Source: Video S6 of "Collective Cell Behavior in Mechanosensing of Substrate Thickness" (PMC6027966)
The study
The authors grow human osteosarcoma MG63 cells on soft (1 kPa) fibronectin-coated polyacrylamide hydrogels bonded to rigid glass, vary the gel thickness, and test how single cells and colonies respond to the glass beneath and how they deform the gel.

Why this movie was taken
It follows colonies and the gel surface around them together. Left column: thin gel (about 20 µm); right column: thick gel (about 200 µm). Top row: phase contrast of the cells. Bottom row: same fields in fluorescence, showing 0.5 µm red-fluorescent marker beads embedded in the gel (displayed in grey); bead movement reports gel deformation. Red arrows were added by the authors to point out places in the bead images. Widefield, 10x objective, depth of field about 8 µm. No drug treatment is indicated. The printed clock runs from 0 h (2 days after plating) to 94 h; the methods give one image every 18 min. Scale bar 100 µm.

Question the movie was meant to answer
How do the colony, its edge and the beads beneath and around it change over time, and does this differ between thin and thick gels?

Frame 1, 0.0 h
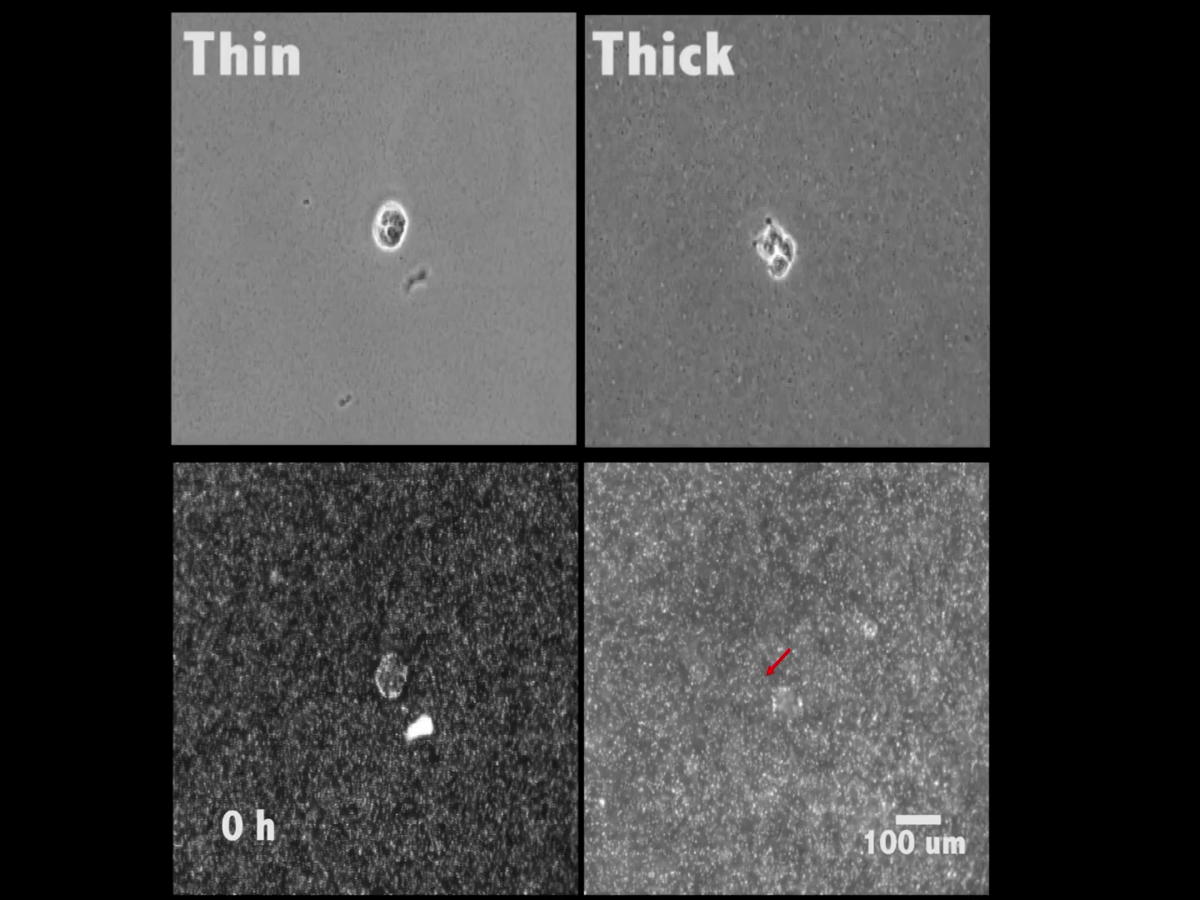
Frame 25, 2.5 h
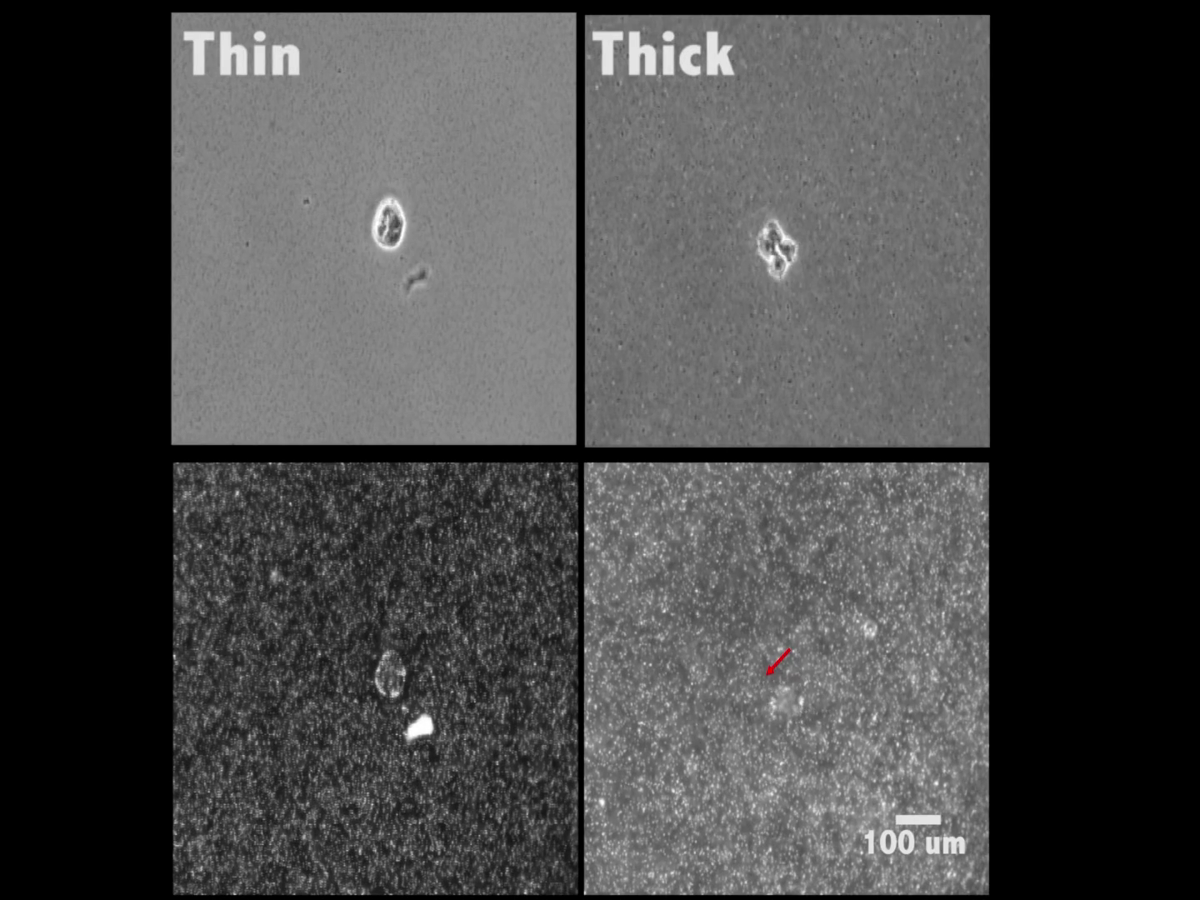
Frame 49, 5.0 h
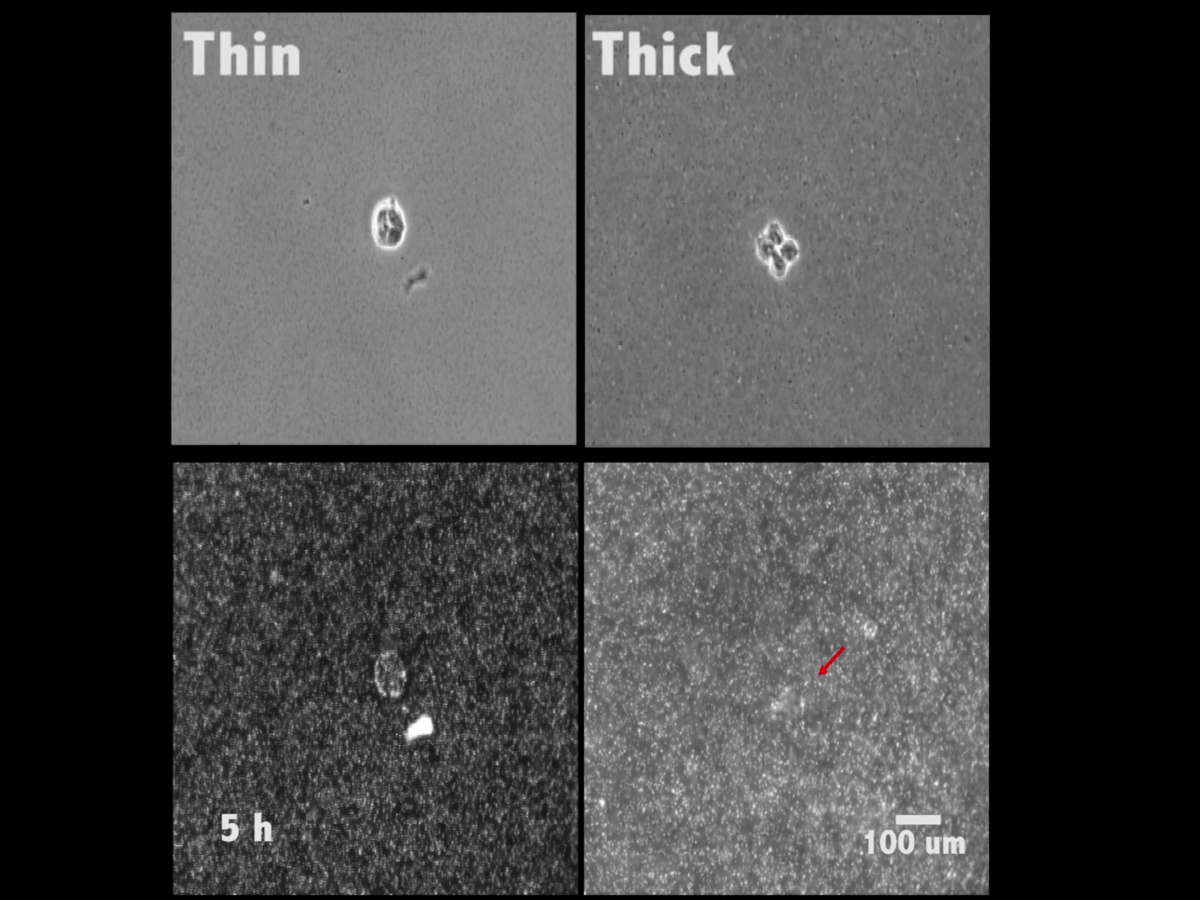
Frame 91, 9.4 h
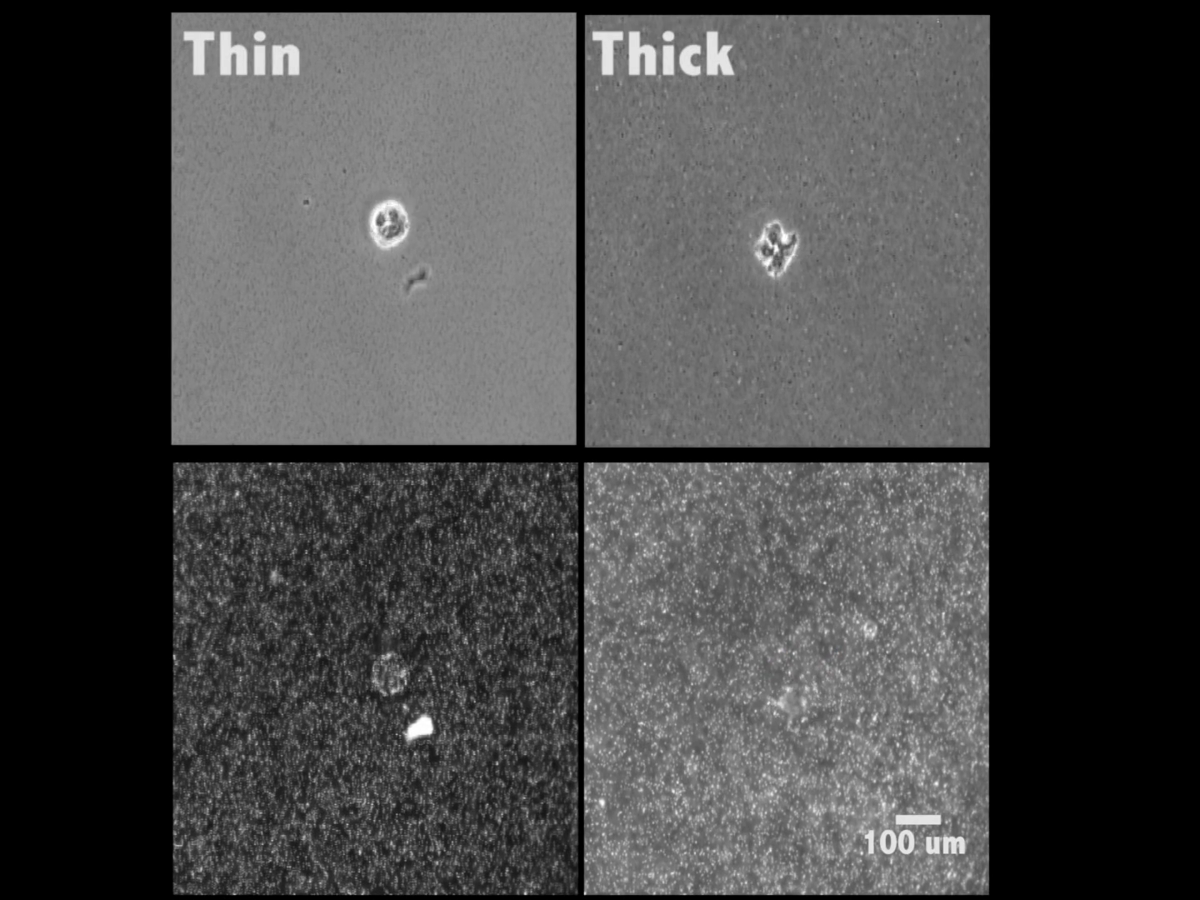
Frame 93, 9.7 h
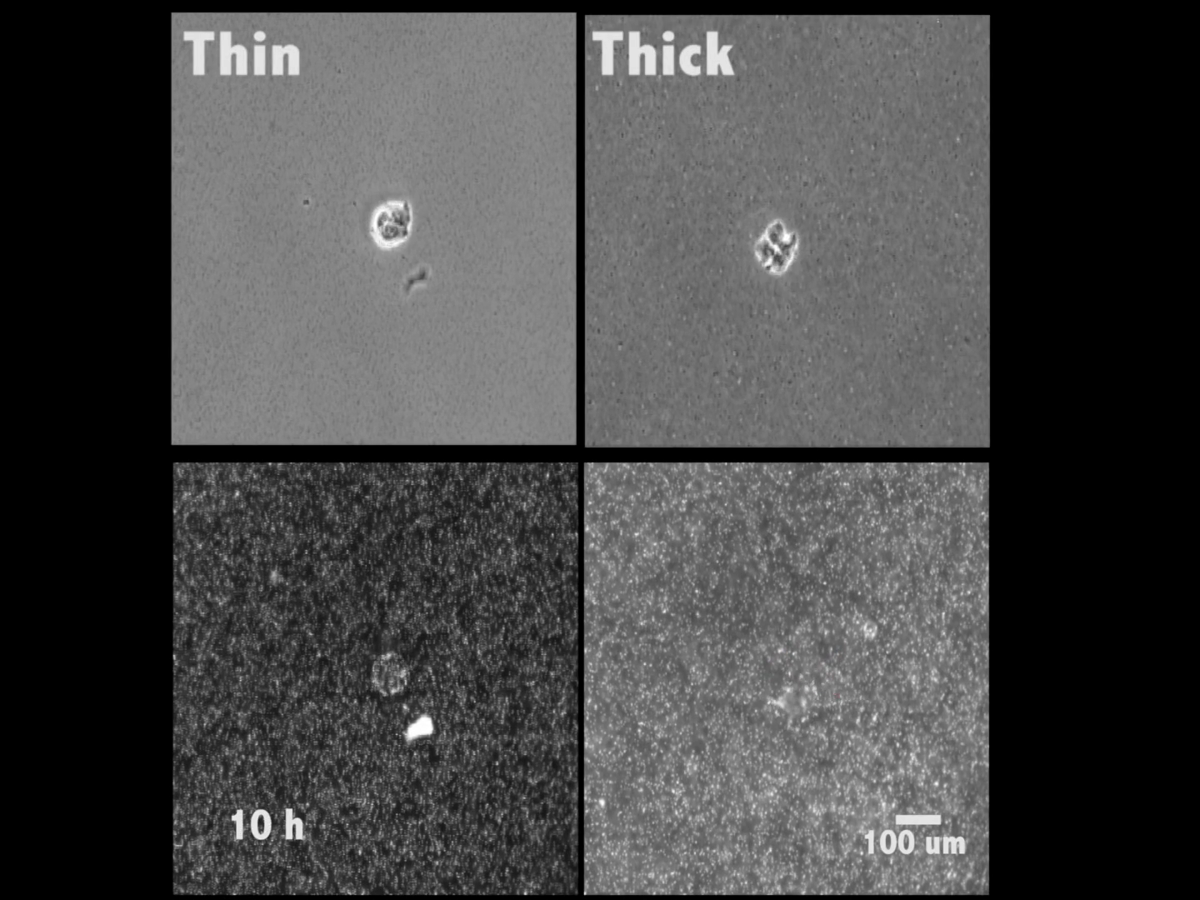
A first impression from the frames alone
Thick-gel bead pattern does not follow the cells displayed above it. The thick-gel cells repeatedly elongate, open into hooks and close again, yet the bead patch grows steadily and keeps a rim whose outline does not match them. At 94 h the cells form a tapered diamond while the bead patch is an irregular shape extended to one side. The earlier notes also record that the same bead recording appears beneath a different colony in Video S3 at another enlargement. A mispaired panel is the simplest reading. This matters because the thin-thick comparison of cell shape and deformation would then combine two colonies. A real decoupling, with gel strain lagging cell shape for many hours, would be more surprising but is less likely.

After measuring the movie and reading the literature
Thick-gel bead movie belongs to another colony
In Video S6 the bead movie shown under the thick-gel cells was recorded under a different colony (the one in Video S3) and enlarged by a third, so the mismatch between cells and gel comes from wrongly paired panels and not from biology.

A colony pulling on a soft gel should leave its imprint in the beads beneath it. In Video S6 the thick-gel cells stretch, hook and close while the bead patch grows roughly steadily with a different shape. The first reader suspected two different colonies. That is correct for this column.

Raw files could not be checked, and shape alone does not settle it. On a thick gel, strain spreads beyond the cells. The correct colony overlaps the disturbed bead area only slightly better than the displayed one, does worse at 2 of 18 times, and area changes do not separate them.

The gel itself gives a sharper test. Beads show as fixed specks in phase contrast, so phase and bead images of one field must register. In 3 of 4 columns they do: S6 thin (r about -0.9), S3 thin (about -0.7) and S3 thick (about -0.41), at scale 1 with shifts of at most two pixels. In S6 thick the correlation is about -0.02, within the null, at early, middle and late times. No scale or shift rescues it, nor do flips or rotations at coarser scales. The phase texture is stable (0.964), so noise is not the reason.

Where do the beads belong? The S6 thick bead panel is the S3 thick bead panel enlarged 1.33 times (r 0.89), time-locked at 11 of 11 samples with one small constant offset. The S3 thick phase image registers with the S6 beads at the inverse scale, while the two thick phase images do not match each other. Mapped into the S6 frame, the compact S3 colony sits on the blurred bead patch. Video S5 tracks this recording too, and Video S4 shows the S3 colony.

The scale bars add a second error: S3 and S6 both draw 100 um as 45 px although the same beads differ in size by a third, and S4's bar disagrees with S3's.

The Methods say both channels came from one visual field. The captions and the figures opened (Figs 4-6, S1, S4B, S5A) do not mention the mismatch, and no correction was found.

Seen: the wrong pairing. Inferred: that it was an assembly slip. Untested: whether any measurement used this pairing. The S3 thick field is correctly paired, and I found nothing against the main thickness result. But the S6 thick column cannot be used to match pinches to protrusions, and any gel-cell decoupling read from it is an artefact.

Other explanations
1. Real decoupling or lag of gel strain from cell shape. Against: the displayed cells are not in the bead field. About 0.01; this movie cannot test it.
2. Same field, phase panel rescaled, shifted, rotated or flipped. Against: no peak over scale 0.70-1.38 or in eight orientations at coarser scales. About 0.01.
3. S3 is the wrong pair and S6 the right one. Against: S3 thick registers at scale 1 with a 1 px shift. Below 0.01.
4. Beads invisible in the S6 phase image because of focus. This could explain S6's null alone, but not why another colony's phase image matches the beads. Rejected.

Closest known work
PMC6027966 (opened): the source, and nearest. It shows this bead recording correctly paired in Video S3 and reports pinches reaching beyond pseudopodia; it does not report the mismatch. What is left as new is only the pairing and scale-bar error.
PMC11444768 (opened, passages): later work citing Tusan et al.; marrow stromal cells deform soft thick gels more than soft thin ones. Same thickness effect, different cells, nothing on S6.
PMC3762859 (not opened; abstract opening only): traction microscopy on thin substrata; background.
No paper noting this mispairing was found.

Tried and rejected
Outline IoU and area-increment correlation: too weak to decide pairing, with 2 of 18 IoU samples against. The bead registration over scales 0.85-1.25 missed the match; 1.20-1.40 found it. A check returned no output; a check had a normalisation fault and was redone as a check. S1-thin vs S3-thin gave z 20.9, not followed up or used. Pinch-by-pinch matching to S3 protrusions was viewed at 7 times but not counted.

